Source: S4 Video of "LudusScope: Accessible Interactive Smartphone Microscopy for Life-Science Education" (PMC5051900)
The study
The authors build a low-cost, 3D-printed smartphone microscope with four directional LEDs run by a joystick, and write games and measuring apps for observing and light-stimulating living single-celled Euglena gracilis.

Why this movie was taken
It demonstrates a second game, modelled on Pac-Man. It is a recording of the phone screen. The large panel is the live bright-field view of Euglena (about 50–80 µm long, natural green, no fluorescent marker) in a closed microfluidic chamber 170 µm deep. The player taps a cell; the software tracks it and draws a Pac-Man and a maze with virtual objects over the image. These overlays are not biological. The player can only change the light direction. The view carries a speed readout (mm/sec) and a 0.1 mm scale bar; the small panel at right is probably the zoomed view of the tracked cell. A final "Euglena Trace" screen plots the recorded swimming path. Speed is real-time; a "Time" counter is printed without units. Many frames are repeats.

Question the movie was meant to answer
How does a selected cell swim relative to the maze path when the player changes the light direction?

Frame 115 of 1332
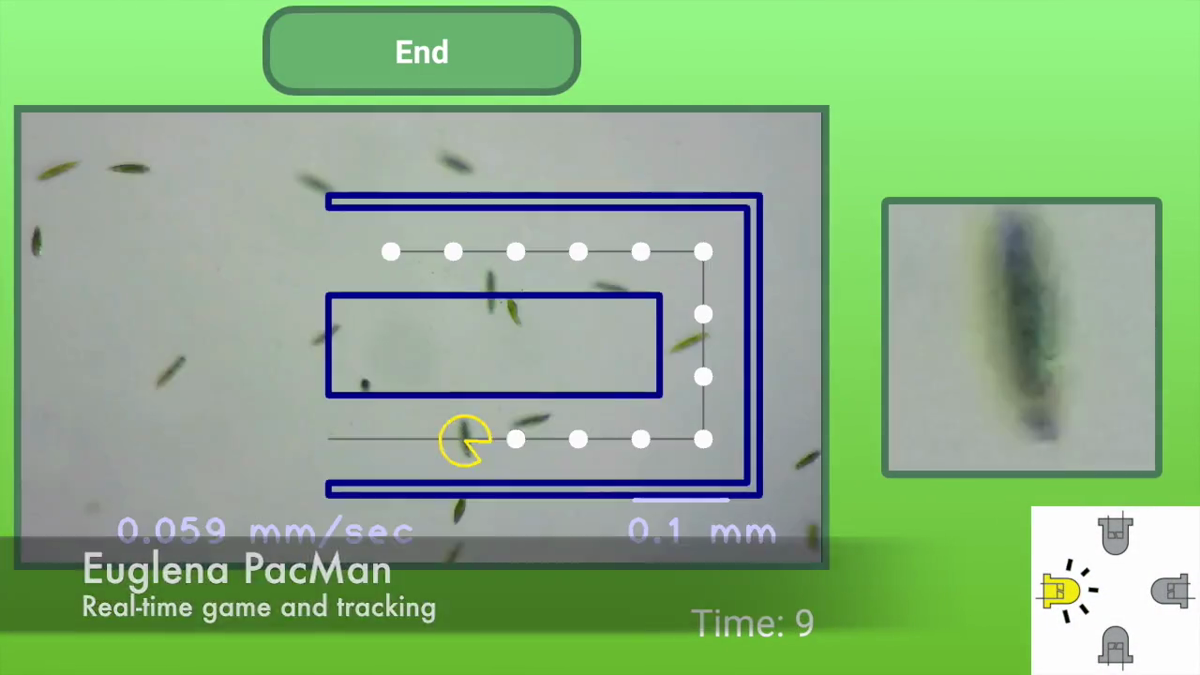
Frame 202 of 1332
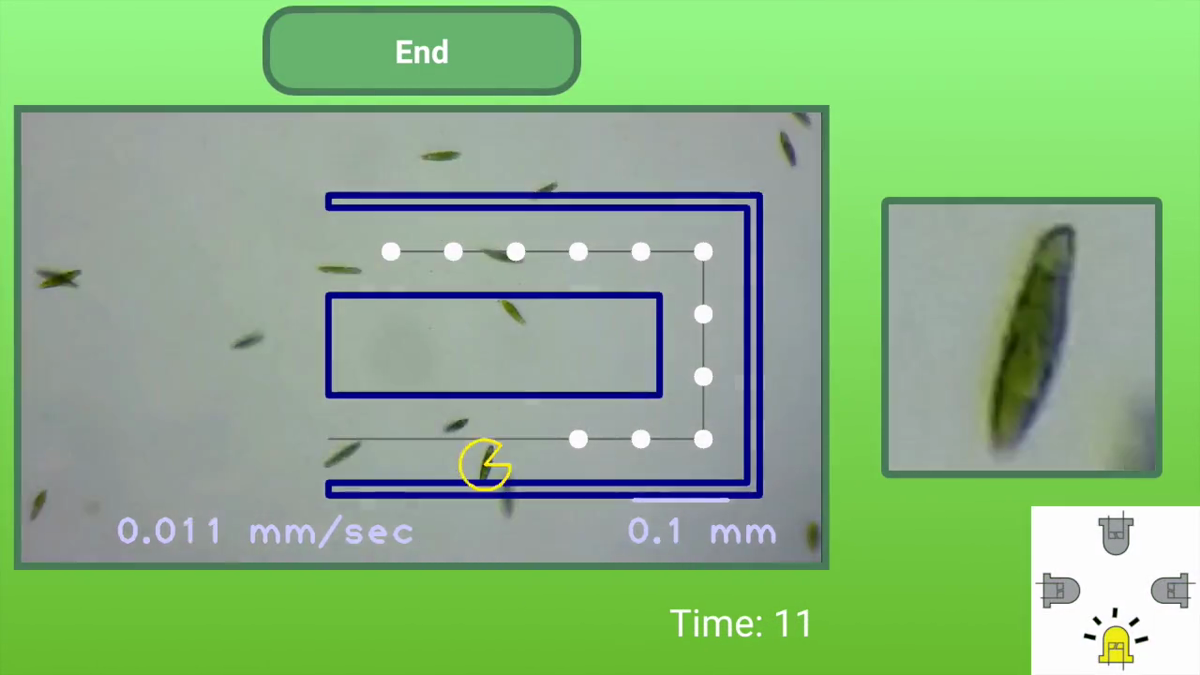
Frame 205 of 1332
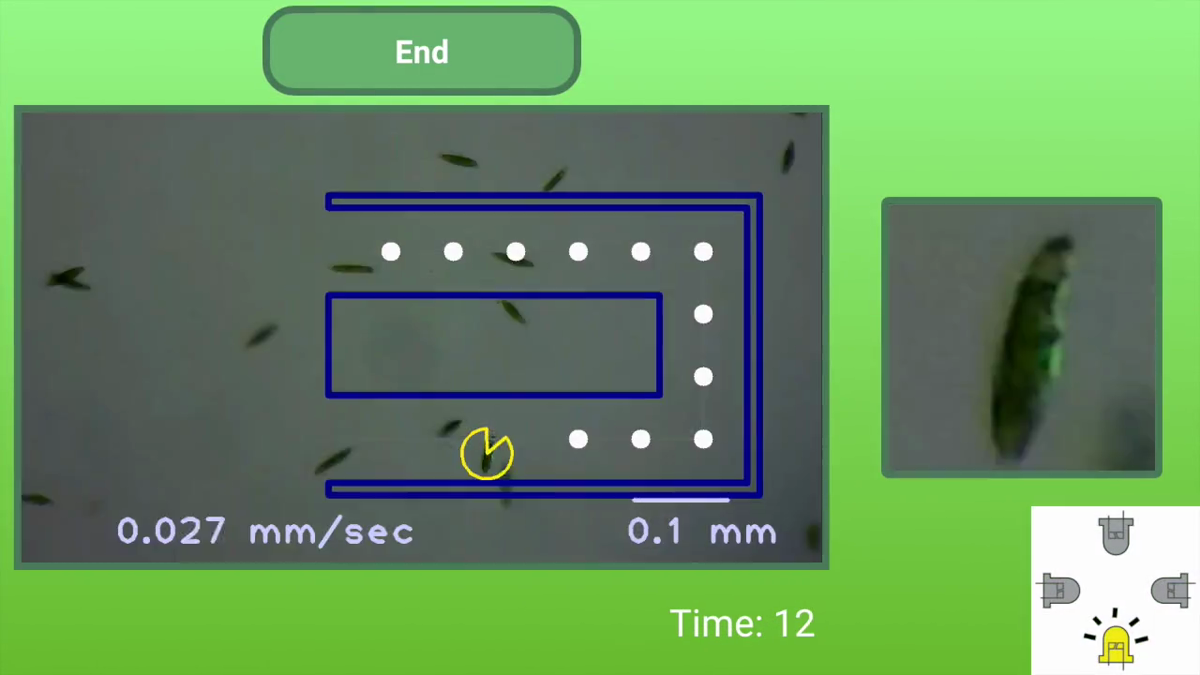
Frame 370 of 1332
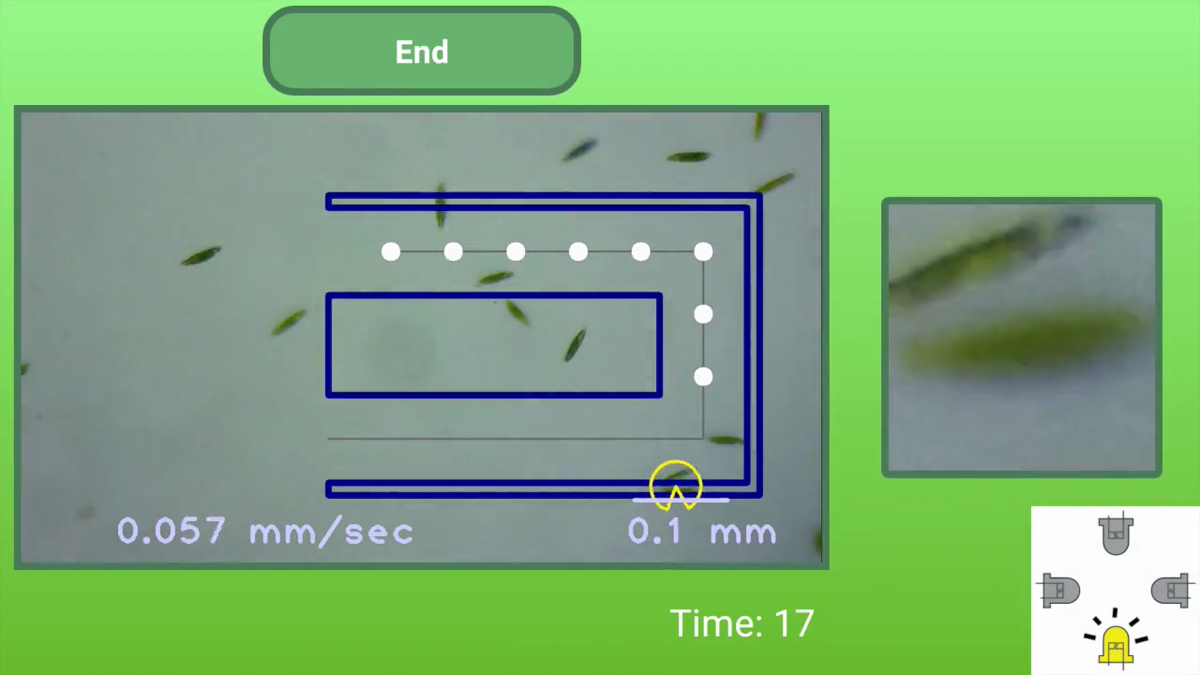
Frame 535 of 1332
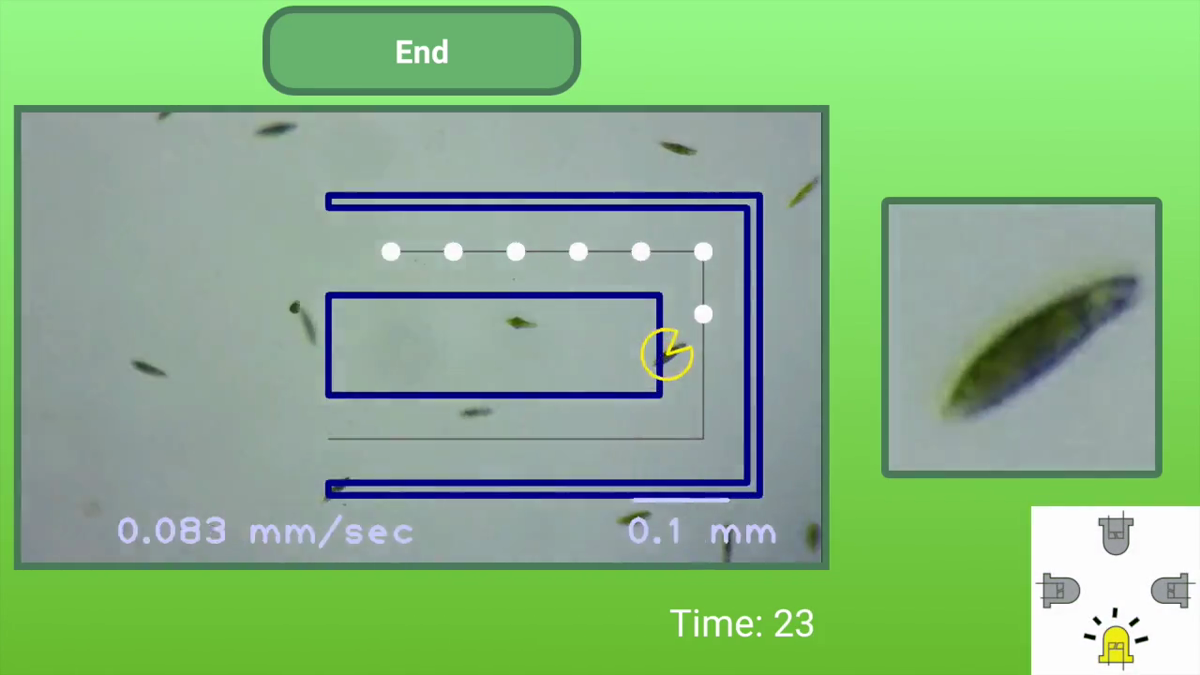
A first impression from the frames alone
The tracked cell turns the same way at nearly every corner, drawing a near-closed polygon through several LED changes. From frames 227 to 566 the marker goes right, obliquely down, down, slowly left, up-left, up, then up-right. On the screen every large turn is clockwise and together they make most of a full circle. The icon meanwhile changes from top to bottom to left to bottom. The trace shows fairly straight sides with sharp corners. Steering by four different lamps should give left and right turns according to lamp position, so constant handedness suggests an intrinsic chiral turning programme. Polygonal swimming by flagellar beat switching after a light increase has been described for Euglena gracilis in other work, and this may be an unplanned example in a game. It also weakens the notes' best phototaxis case (frames 265 to 370), because those two turns could be the first corners of the polygon. A second cell lies alongside at 370 to 378, so the loop may join two swimmers.

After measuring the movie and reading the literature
Cell turns both ways; its loop isn't one-handed
The steered Euglena turned clockwise at all four corners of one loop, but over the whole movie it turned left about as often as right, so the loop looks like loose steering away from the lamps plus one spin on the spot, both already known.

The loop is real and belongs to one cell. In the zoomed view the same olive, slightly defocused Euglena stays under the marker while a sharper neighbour passes and leaves. All four vertices of the loop are clockwise: about -102 degrees at frames 277-325, a large turn at 352-409, -47 by 475 and -96 by 514. So far the first reader is right.

The idea of a built-in handed programme fails on the same cell. Over the whole movie its path makes 10 left and 12 right turns above 30 degrees, one of the left ones being a false fit. The clearest left turn, seen directly, comes just before the window: with the bottom lamp on, the pale front end swings from down, through right, to up, about 165 degrees. Another left turn, +54 degrees, begins as the window closes. Other cells show no significant handedness (38 left, 52 right), and in S5 the two responding guided cells turn in opposite senses.

What does drive the turns? Over the whole movie the cell heads away from the lit lamp in 31 of 44 independent steps, more than nearly all shifted lamp sequences give. But inside the loop the count is only 8 of 13. It swims up-left, partly toward the lit left lamp, for well over a second. Large turns go toward "away" in 16 of 22 for this cell, 39 of 68 for all cells and 16 of 24 in S5, none clearly significant. Other cells align clearly only with the left lamp. Loose negative phototaxis is the best account of the loop, but polygonal or random turning cannot be excluded for a single cell. The source paper's own scores show responses vary widely between days, and its model makes turn sign depend on the lamp.

The lower vertex is not a simple corner. Swimming partly toward the newly lit bottom lamp, the cell stopped advancing and rotated on the spot, by about 505 degrees in 1.9 s on my reading of successive images; the automatic value is 323 because the neighbour merged with it. Rotation begins before the neighbour enters the zoom view, so contact is unlikely to start it, though contact and walls are not ruled out. That it is a response to light is inferred from one event.

On-site rotation after a light increase is known (PMC5325543), and polygonal swimming and spinning are described by the same laboratory (PMC11588070). Fig 3C plots this loop without analysing turns. Nothing new is established. A useful test needs known light levels, undirected steps and resolvable body roll.

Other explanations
(1) Built-in turning of constant handedness: <5%. For: 4 of 4 loop vertices clockwise. Against: 10 left versus 12 right turns in the same cell, the ~165 degree left turn at 181-196, +54 at 565-601.
(2) Polygonal swimming without fixed handedness contributing to the loop: ~15%. For: fairly straight sides, sharp corners, delays of over 1 s after lamp changes, loop alignment only 8 of 13. Against: unequal corners (-102, ~-505, -47, -96), lamp changes inside the loop. Cannot be excluded; light level unknown.
(3) Random turning unrelated to lamps: ~15%. For: the same 8 of 13 and the non-significant turn tests. Against: 31 of 44 steps and the shift null over the whole movie.
The spin alone has two further rivals. Neighbour contact, ~10%: overlap in projection at 373-388, but rotation starts at 355-361 before the neighbour enters the zoom view and continues after it leaves. Chamber wall, ~10%: the cell changes focus at ~319-325 and stays blurred to ~424; depth is not measurable.
(4) Tracker swap: <3%; one continuous cell in the zoom panel.

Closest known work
Nearest: PMC11588070 (PNAS 2024, Riedel-Kruse lab; opened by passages): E. gracilis with side lamps and light from below shows negative phototaxis, polygonal swimming (~500-1,500 lx) and localized spinning (>3,000 lx) by switching two flagellar beats. Same organism, geometry and repertoire; differs in measured intensity and beats. What is left as new here: nothing established; only one spin by one cell at a lamp change.
PMC5325543 (PLoS One 2017; opened by passages): strong blue light changes straight swimming to on-site rotation within 2.0 s. Same on-spot rotation; differs in uniform pulses and many cells.
PMC10894875 (2024; opened by passages): helical, polygonal and spinning modes with rising light; polygon angles and directions vary, against one fixed handedness.
Tsang, Lam, Riedel-Kruse (Nat Phys 2018), the original polygon paper, is cited in PMC11588070; not found in PMC and not opened.

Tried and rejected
Marker circle fit: missing at 358-379 and 394-427, where text and maze wall cover the ring, and false at about 355; body axis from the zoom panel used for the loop instead. First zoom crops included the panel border; corrected in a check. Automatic unwrapping failed at 376-388; read from tiles. First lamp readers missed the top lamp; corrected in a check. Turn-sign tests over all cells were not significant in either movie. S5 ring detection was polluted by the banner in some frames and the first run crashed; only clean stretches used. Body roll not measurable. My first draft gave phototaxis 80% on 4 of 5 corners; lowered after the loop-only test gave 8 of 13.

